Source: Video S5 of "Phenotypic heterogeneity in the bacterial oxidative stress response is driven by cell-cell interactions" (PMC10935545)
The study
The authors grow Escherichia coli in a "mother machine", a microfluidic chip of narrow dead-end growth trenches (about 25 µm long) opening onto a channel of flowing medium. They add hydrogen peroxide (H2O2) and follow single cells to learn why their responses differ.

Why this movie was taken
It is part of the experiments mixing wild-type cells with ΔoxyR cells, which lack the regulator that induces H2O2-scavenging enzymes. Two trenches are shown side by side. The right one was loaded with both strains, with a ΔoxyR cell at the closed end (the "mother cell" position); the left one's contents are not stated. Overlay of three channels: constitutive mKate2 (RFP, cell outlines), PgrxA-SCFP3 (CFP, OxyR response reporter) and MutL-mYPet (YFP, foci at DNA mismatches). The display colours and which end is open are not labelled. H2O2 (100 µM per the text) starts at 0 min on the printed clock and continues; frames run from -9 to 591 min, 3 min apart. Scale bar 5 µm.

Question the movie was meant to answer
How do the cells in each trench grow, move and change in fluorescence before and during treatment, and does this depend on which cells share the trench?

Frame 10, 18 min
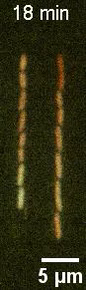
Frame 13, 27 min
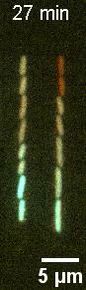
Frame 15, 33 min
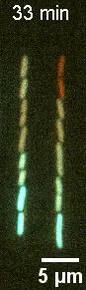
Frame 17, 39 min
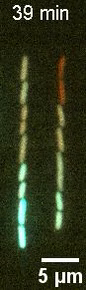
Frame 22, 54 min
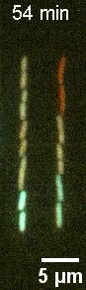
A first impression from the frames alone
Many barely induced neighbours protect better than one or two strongly induced ones. Seen: in the first 15–40 min, when wild-type reporter is absent or low, the ΔoxyR mother keeps elongating and divides, although mouth cells slow. At 102–145 min the neighbours are strongly induced but number only one or two lineages, and ΔoxyR growth fails. Inference: the length of scavenging cells, or distance from the mouth, may matter more than induction per cell. Alternatively basal scavenging suffices for a short exposure and damage accumulates later. The reporter also lags and may not track scavenger activity.

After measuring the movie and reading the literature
Sensitive bacteria stop growing as protective neighbours dwindle
In 3 of 4 measured trenches, peroxide-sensitive E. coli grew behind a long row of normal cells and stopped as that row shrank to about 6-8 µm, but nothing here shows that unprepared neighbours protect better than prepared ones, and one trench stopped behind a row that was still long.

First, what is missing: no movie places ΔoxyR cells behind naive and induced neighbours at equal length and equal exposure, and internal peroxide is not measured. The headline, many barely induced neighbours protecting better than a few induced ones, is therefore untested as a cause, and the nearest comparisons do not favour it.

The growth pattern is real. The ΔoxyR block, which cannot switch on scavenging genes, doubles from 3.2 to 6.6 µm between 0 and 39 min, slows as the wild-type barrier shrinks below about 10 µm, and stops near 132-144 min with two wild-type cells left. The reporter description is half right: neighbours are dim for about 15 min, but by 24-39 min are on average as bright as at 102 min.

Mutant-only trenches explain much of the early growth. In 15 tracked trenches elongation falls from 0.013 per min to 0.007, 0.004 and 0.001 in successive 12-min windows, as in Fig. S1H. Four trenches with a wild-type barrier were not clearly faster in 0-12 min (p=0.064), and not at all once divided by their noisy pre-treatment rates. They were clearly faster from 12 min (p=0.003), when neighbours are inducing. At near-equal barrier length, growth behind induced cells equalled or exceeded growth behind naive cells in 3 of 3 trenches.

That barrier amount matters is the paper's own message: barrier length is a top predictor, and Fig. 4E plots mutant growth ending as wild-type cells leave. Growth fell with a thinning barrier in 3 of 4 trenches here. Brightness probably reports the peroxide each wild-type cell meets, rising because the barrier thins (inference). Distance from the mouth is unlikely, since mutant-only cells arrest at every depth.

Two results go against barrier length alone. In mmc5 trench 2, mutants arrested by about 100 min behind 14 µm of wild-type cells, where trench 4 mutants still grew at 0.012; its mother later swelled and was lost. And late in main and trench 1, growth was nearly zero at 7.0-7.5 µm although faster growth was seen earlier at similar or shorter lengths. Trench 2 had the shortest barrier at onset and the brightest innermost wild-type cell at 24-48 min, so early exposure may decide later arrest, but this is one lineage.

Overall: a real pattern already plotted in the source, with an added contrast confounded by time. The needed experiment is mutants behind pre-induced or naive barriers of equal length, with an intracellular peroxide sensor.

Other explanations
(1) Naive WT cells in number protect better than a few induced cells (headline). The needed test, equal time and exposure with different induction and length, cannot be run on these movies. Number and induction are confounded; at near-equal length the induced barrier was equal or better in 3 of 3 trenches. As a claim that lack of induction does not matter: about 10%. 'Amount matters' merges with the best explanation.

(2) Exposure history or delayed inhibition. For: mmc5 trench 2 had the shortest barrier at onset (11.1 µm mean over 0-12 min vs 16.4-19.0 µm in the other three) and the brightest innermost WT at 24-48 min (106-108 vs 75-91 elsewhere), then slowed to 0.0009 by 96-108 min behind 14.3 µm, innermost-WT reporter 83; trench 4 grew at 0.0124 behind 14.7 µm, reporter 73. Late hysteresis in main and trench 1 also fits. Against: 1 lineage; it was growing at 0.011 at 48-60 min. Main cause about 20%; contributor about 50%.

(3) Distance from the mouth: below 5%. Mutant-only cells arrest at all depths and Fig. 4A shows outermost cells respond alike at any depth.

(4) Crowding: below 3%. Main ΔoxyR cells stay arrested after the trench below them empties.

(5) Artefact (drift, bleaching, splicing): unlikely. mKate2 rises after arrest and the left trench keeps growing.

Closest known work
Nearest: PMC10935545 (opened; source). Same system and movie; reports barrier length as main predictor and plots ΔoxyR arrest as WT cells leave. Left as new: only the explicit naive/induced contrast (not supported) and the trench-2 exception (1 lineage).

PMC11272383 (opened at passages): WT E. coli restore low mutation rate in peroxide-degradation-deficient Hpx- cells in coculture, and cites earlier WT protection of Hpx- and ΔoxyR. Same: collective detoxification. Differs: bulk, mutation rate, no induction state.

PMC3033426 and PMC12094017 (abstracts only): scavenging microbes protect catalase-lacking Prochlorococcus; bulk, other organisms.

PMC4975445 (abstract only): model of enzyme and membrane roles in E. coli H2O2 defence.

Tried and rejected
Automatic boundary from a global colour split failed in several early frames; replaced by interpolation and septum tracking. Profile-stretch rates worked on mmc3 and the left main trench (0.014-0.018) but were erratic on the right main trench, which has few septa (0.0076-0.025, including apparent growth of arrested cells), so they are not used there. Mixed and mutant-only rates come from similar but not identical borders (strain border or septum versus septum). One of 16 mmc3 trenches had no trackable septum. mmc4: the ΔoxyR mother at x=592 does not grow despite a WT barrier, but was already abnormally bright and barely growing before treatment, so it is not counted for or against. Other mmc4 trenches were not measured. mmc2, mmc7, mmc8 not opened (no ΔoxyR/WT mixture described). Searches 24-26, 31, 32 found no naive-versus-induced barrier comparison.

